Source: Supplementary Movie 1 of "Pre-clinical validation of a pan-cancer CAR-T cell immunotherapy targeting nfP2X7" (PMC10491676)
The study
The authors engineer human T cells with a chimeric antigen receptor against nfP2X7, a non-functional form of the ATP-gated channel P2X7 reported on cancer cells, and test them on cancer cell lines and on human tumours grown in immunodeficient NSG mice.

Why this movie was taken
It is part of the examination of how the injected T cells interact with a tumour in a living animal. Human MDA-MB-231-LM2 breast cancer cells expressing GFP (low level) grew in the mammary fat pad for about 2 weeks. The anaesthetised mouse then received, by tail vein, nfP2X7-M CAR-T cells (medium-hinge receptor) labelled with CellTracker Orange, and 50 kDa Cy5 Dextran to show blood vessels with active flow. The surgically exposed tumour was imaged immediately by two-photon microscopy (20x objective). Single panel; the display colours of the channels are not stated. The methods give 5 ms between images, but no clock is printed and the movie's real duration is not stated. Scale bar 50 µm.

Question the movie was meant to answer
How do the labelled CAR-T cells behave relative to the tumour's blood vessels, and do they move or change position during imaging?

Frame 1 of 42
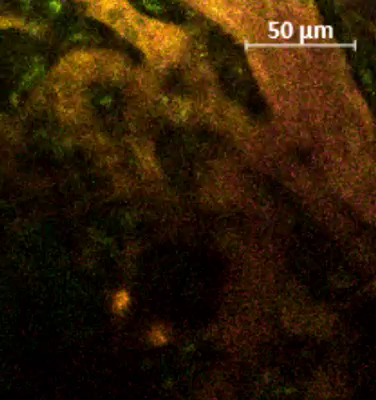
The tumour is being supplied by an irregular, wide vascular bed, and at least two of the infused T cells are probably already lodged within it or beside it. Human breast cancer cells in the mouse fat pad depend on host vessels, and these same vessels deliver the CAR-T cells. The 50 kDa dextran fills perfused lumens, so the broad branching bands are probably plasma-filled vessels. The largest is about 40 µm across, and a neighbouring one curves around an islet of unfilled tissue, the dilated, looping form typical of tumour angiogenesis. Hazy signal between the bands could be leaked dextran or vessels out of focus. Weak patches between the vessels probably include GFP-expressing tumour cells, though stromal autofluorescence could contribute.

Two compact bodies, each roughly 8–10 µm, fit CellTracker-labelled CAR-T cells. They sit apart from the widest vessels, beside a dark, unperfused area. So soon after injection they could be held in small, poorly filled capillaries; one plane cannot show that they have left the blood.

In other tissues, T cells tether by selectins, arrest by integrins, then crawl and cross endothelium. The movie asks whether these cells flow past, stay put or migrate; receptor engagement with nfP2X7 is not reported here.

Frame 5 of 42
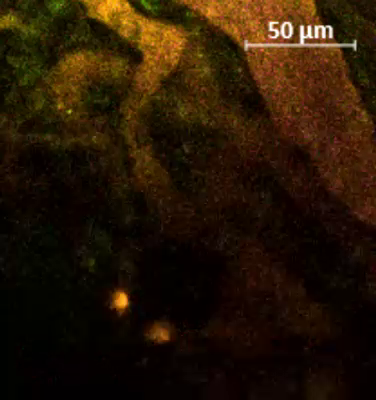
The two labelled T cells are holding their positions, each staying within about 1–2 µm, which fits arrest or trapping rather than being carried along with plasma. This rests on only two views, because frames 1 to 4 repeat one image, so whether the cells crawl cannot be judged yet. Both bodies look rounder and better defined, but this is probably not a shape response by the cells: the whole vascular pattern changes between those two views, as expected if the imaged plane shifted in depth through focusing or breathing.

The new plane reveals more of the vascular architecture. The bright upper vessel continues as a branch that tapers from roughly 20 µm to under 10 µm and runs toward the T-cell region, fading before it reaches them. Sudden perfusion of that branch is less likely, because its neighbours dim or sharpen at the same moment. Much of the haze noted earlier was therefore probably vessels at another depth, rather than leaked dextran. A faint streak leads from one T cell toward the tapering branch, perhaps a narrow, poorly filled capillary, although glow from the cell could contribute. The other cell has no equally clear lumen, so whether it sits in a capillary or in tissue remains open.

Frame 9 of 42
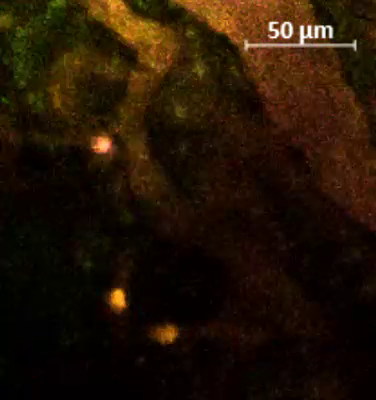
Flow is now bringing additional cells through the tumour while the two resident T cells stay lodged, one of them beginning to creep. A bright body about 8 µm wide and at least 19 µm long, cut off by the field's edge, lies along the axis of the largest vessel in frame 6 only. This is probably a labelled cell swept past in the blood and smeared by its motion during the scan, which would support reading this band as a perfused lumen.

By frame 9 a compact, roughly 9 µm body has appeared beside the tapering branch, at the lower margin of the dextran-filled loop, absent one frame earlier. Crawling would normally leave intermediate positions, so blood flow probably delivered it, although entry from another depth is possible. Its round outline suggests slow passage or a pause, but one frame cannot establish arrest. Its channel mix differs from that of the resident cells, so its identity as a CAR-T cell is provisional.

The middle resident shifts only about 1 µm, no more than the tissue. The lowest one edges forward in the same direction in every frame, about 3 µm in all, while the tissue around it drifts little or slightly the other way. That is slow real displacement, probably slipping under flow or crawling; it is too small to separate the two.

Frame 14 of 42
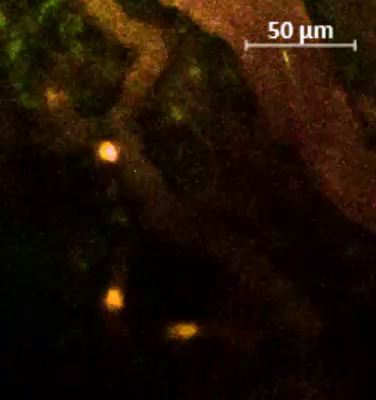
The lowest T cell now slips instead of creeping. It moves about 8 µm, mostly in one step between frames 12 and 13, while the surrounding tissue drifts about 2 µm the opposite way, so it gains roughly 10 µm on the vessels. Its closest labelled neighbour moves only with that drift and so stays put. The slipping cell also lengthens to about 13 by 7 µm, along a faint dextran streak ahead of it. It is therefore probably squeezed inside a narrow, weakly perfused capillary and pushed forward by plasma pressure, which now favours an intravascular position. Crawling along the wall remains possible, and without a clock the speed cannot separate the two.

The cell that arrived beside the tapering branch stays in view through all six frames. It moves about 4 µm at first, then edges on by only 1–2 µm relative to the tissue, so the wall or a narrow mouth now holds it back strongly. Its channel mix still differs clearly from the residents', so its identity as a CAR-T cell stays provisional, although its size and brightness fit.

In the largest vessel, a thin streak in frame 14 alone suggests something still passing quickly, but it is too narrow to call a T cell.

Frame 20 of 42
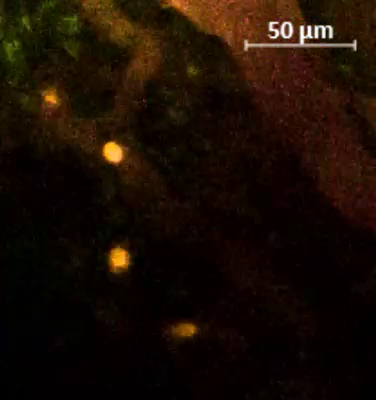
The middle T cell, one of the original residents, has now broken free and moved along its path. It holds through frames 14–18, creeps about 3 µm by frame 19, then jumps about 14 µm by frame 20 toward the cell held beside the tapering branch. The surrounding tissue drifts less than 2 µm over the interval, so this is real displacement. The jump follows a faint dextran streak that lay ahead of the cell, and the cell is rounder afterward. It was probably wedged in a narrow, weakly perfused capillary and then pushed on by plasma pressure into a slightly wider stretch, although a change in focus could also alter its outline. Crawling remains possible without a known frame interval, but a long hold and a sudden jump look more like release.

The cell beside the tapering branch is not fully arrested. Relative to the drifting vessels it edges another 3–4 µm, on toward the faint band below, which fits slow rolling or slipping along a wall, or crawling with the flow. Its channel mix moves closer to the residents', strengthening its identity as a CAR-T cell. The lowest cell has nearly stopped again and stays elongated, so its earlier slip ended in renewed retention. A hazy body near the tumour-cell patch sharpens while staying fixed relative to the tissue, perhaps another T cell coming into focus.

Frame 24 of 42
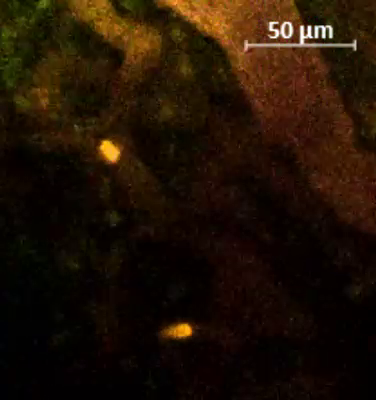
The middle T cell's hold has ended and blood flow now appears to carry it away, while two labelled cells stay retained. From its frame-20 position it moves roughly 30, 40 and then 50 µm in successive frames, first rising toward the wider faint dextran band below the arrested cell, then curving down along that band. It is dim and blurred near the field's edge in frame 23 and gone by frame 24. Only one such body appears in each frame, so this is probably the same cell, though large steps leave identity inferred. The lengthening steps and curved route favour release from a capillary into a better-perfused vessel and strongly weaken crawling, even without a clock.

The cell beside the tapering branch shifts under 2 µm, so retention is cell-specific rather than caused by stopped flow. It and the lowest cell look longer, perhaps deformed by confinement, but the vessels sharpen too, so focus may contribute. The hazy body near the tumour-cell patch fades in place, more likely leaving focus than departing.

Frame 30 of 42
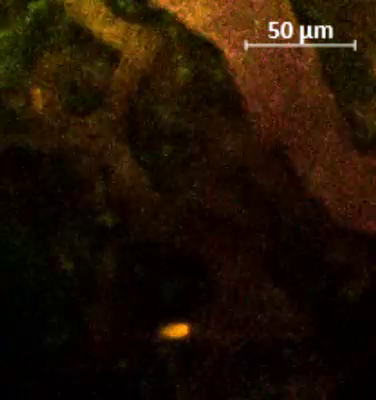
The second retained T cell has now let go and been swept off by blood flow, so its long hold was reversible and it had probably not entered the tumour tissue. The cell beside the tapering branch stays within about 1 µm through frame 27, then moves roughly 25 µm down the faint dextran band by frame 28 and, if the lone body in frame 29 is the same cell, about 85 µm more before vanishing by frame 30. The jump from near-stillness to such steps separates this release from the slow creep that preceded it. The cell rounds up on release, suggesting that its elongation came from confinement or attachment.

It follows the same band as the middle T cell. The tapering branch and the lower limb of the dextran loop both look continuous with that band, so the cell had been held near a junction on a perfused route. Because the band appears wider than the cell, adhesion to the wall, or lodging at a side-branch mouth, may explain its hold better than a tight plug; what broke it is unknown.

The lowest T cell remains elongated and stays with the tissue, so the release was local. The hazy body near the tumour-cell patch reappears in place, supporting focus loss earlier.

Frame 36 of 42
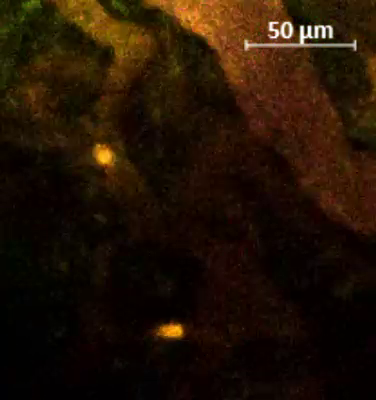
Blood flow has probably brought another CAR-T cell into the same local route, showing that this part of the network is still supplied after two retained cells left. No compact moving body is visible from frames 31 to 34. An irregular body about 11 µm wide then appears in frame 35 beside the faintly filled loop around the dark islet. By frame 36 a round, roughly 9 µm body lies about 24 µm away, at the faint band the released cells followed.

If these are one cell, that step suggests transport in plasma through a side branch feeding the band. Its ragged outline in frame 35 may come from motion during the scan. The hazy body near the tumour-cell patch dims beforehand, so it could be the source, but faint signal remains there afterward, which weakly favours a separate arrival. Arrest cannot yet be judged.

The lowest T cell stays elongated. Its roughly 2 µm shift follows the vessels' drift, so it is still retained, not crawling.

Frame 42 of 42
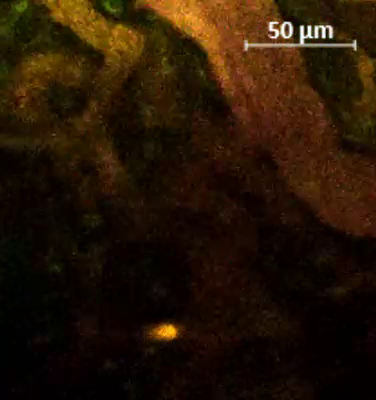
The route beside the dark islet is now a thoroughfare, carrying T cells through rather than holding them. The cell seen at the faint dextran band in frame 36 lay within about 2 µm of the earlier holding site beside the tapering branch, allowing for drift, yet it does not arrest: if the single bodies seen next are the same cell, it moves about 74 µm by frame 37 and 61 µm by frame 38. A narrowing at that site therefore cannot by itself explain the earlier hold.

In frame 38, while that cell is far downstream, a smear about 10 µm long appears upstream on the lower margin of the dextran loop, and only in that frame. It is probably a second cell arriving, because a compact body lies further along in frame 39, roughly 84 µm away, and about 80 µm further still in frame 40. Both cells follow nearly the same line, as expected for transport in one perfused vessel, and they dim downstream, perhaps as the vessel leaves the focal plane.

The lowest T cell remains lodged, its roughly 3 µm shift matching the vessels' drift. Its tapered end trails behind, which fits confinement or wall attachment.

Over the movie, the labelled cells show capture, slow creep, stop-and-go and release, but no clear extravasation or contact with tumour cells, and crawling is not established. Whether nfP2X7 recognition contributes to retention cannot be judged here.

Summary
Host vessels perfuse this human breast tumour and deliver the infused CAR-T cells. Dextran marks a wide vessel and an irregular, looping network whose lower branches fill faintly. Times are frame numbers because no reliable clock is available, and frames 1–4 repeat one image.

From frame 1, two T cells are held beside a poorly filled area, and a third appears beside the tapering branch by frame 9. The lowest cell creeps, slips forward at frames 12–13, then lodges again, elongated, through frame 42. The middle cell jumps at frames 19–20 and is carried off by frame 24. The third cell leaves at frames 27–30. In frames 35–40, probably two further cells pass along much the same route without stopping; both are in view in frame 38.

The tissue drifts sideways. Measured against nearby vessels, the third cell crept about 10 µm between frames 9 and 20, in the direction later cells travelled. The lowest cell advanced about 15–18 µm by frame 20, then stayed put. Capillary confinement or wall adhesion probably opposes plasma drag, and release returns the cells to flow.

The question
The movie answers partly. Labelled T cells do change position: some are retained, creep or move stepwise and are released (frames 12–13, 19–24 and 27–30), others are transported without arrest (35–40), and one remains lodged to the end (20–42). Their routes follow faint dextran bands, so they are probably inside vessels. The authors title the movie as adhesion to a blood vessel, which fits, although adhesion itself is not labelled. No cell clearly crosses a vessel wall or contacts tumour cells. In the paper's companion movie, by contrast, a cell changes shape and comes to lie beside the dextran-filled lumen.

Held cells creep about 1 µm per frame and released ones travel 50–85 µm, a contrast that needs no clock. At 5 ms, such steps would imply 10–17 mm/s, whereas capillaries and venules in mouse ear skin flow below 0.1 mm/s (PMC6048163), so the displayed interval is probably longer, perhaps around a second or more. At about one second, the creep would exceed the roughly 9 µm/min of T cells crawling in mouse kidney capillaries (PMC5821889), favouring slipping or rolling. Much slower tumour flow would remove that argument, so crawling stays possible. Receptor-dependent retention is untested.

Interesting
1. Retention is reversible and local: two cells leave while the lowest stays, and a later cell passes within about 2 µm of the third cell's holding site without stopping. A fixed narrowing is therefore not enough. Adhesion differing between cells, differences in cell size or stiffness, or brief pressure changes could explain it. I am confident of the release but unsure of its cause. Timed volumetric imaging with integrin blockade, and comparison with untransduced T cells or CAR-T cells of irrelevant specificity, would separate adhesion from trapping and test receptor dependence.

2. The visible stops lie in faintly filled branches or at their junction, while the widest vessel shows only brief streaks. Slow or narrow segments may favour retention, so uneven perfusion could determine where CAR-T cells gain access. In solid tumours generally, irregular flow and unresponsive endothelium hamper leukocyte adhesion and entry (PMC3769630). Confidence is low to moderate, because few cells are seen and fast ones may be missed. Line scans of flow, an endothelial label and mapping of many arrest sites would test it.

3. The lowest cell lengthens during its slip and stays elongated after it stops, with a tapered end trailing. Confinement or drag on a wall attachment would deform it passively, whereas a polarised crawling cell would organise its own front and rear. Confidence is moderate for the shape and low for the cause. F-actin or uropod reporters, with the vessel wall labelled, would distinguish these.

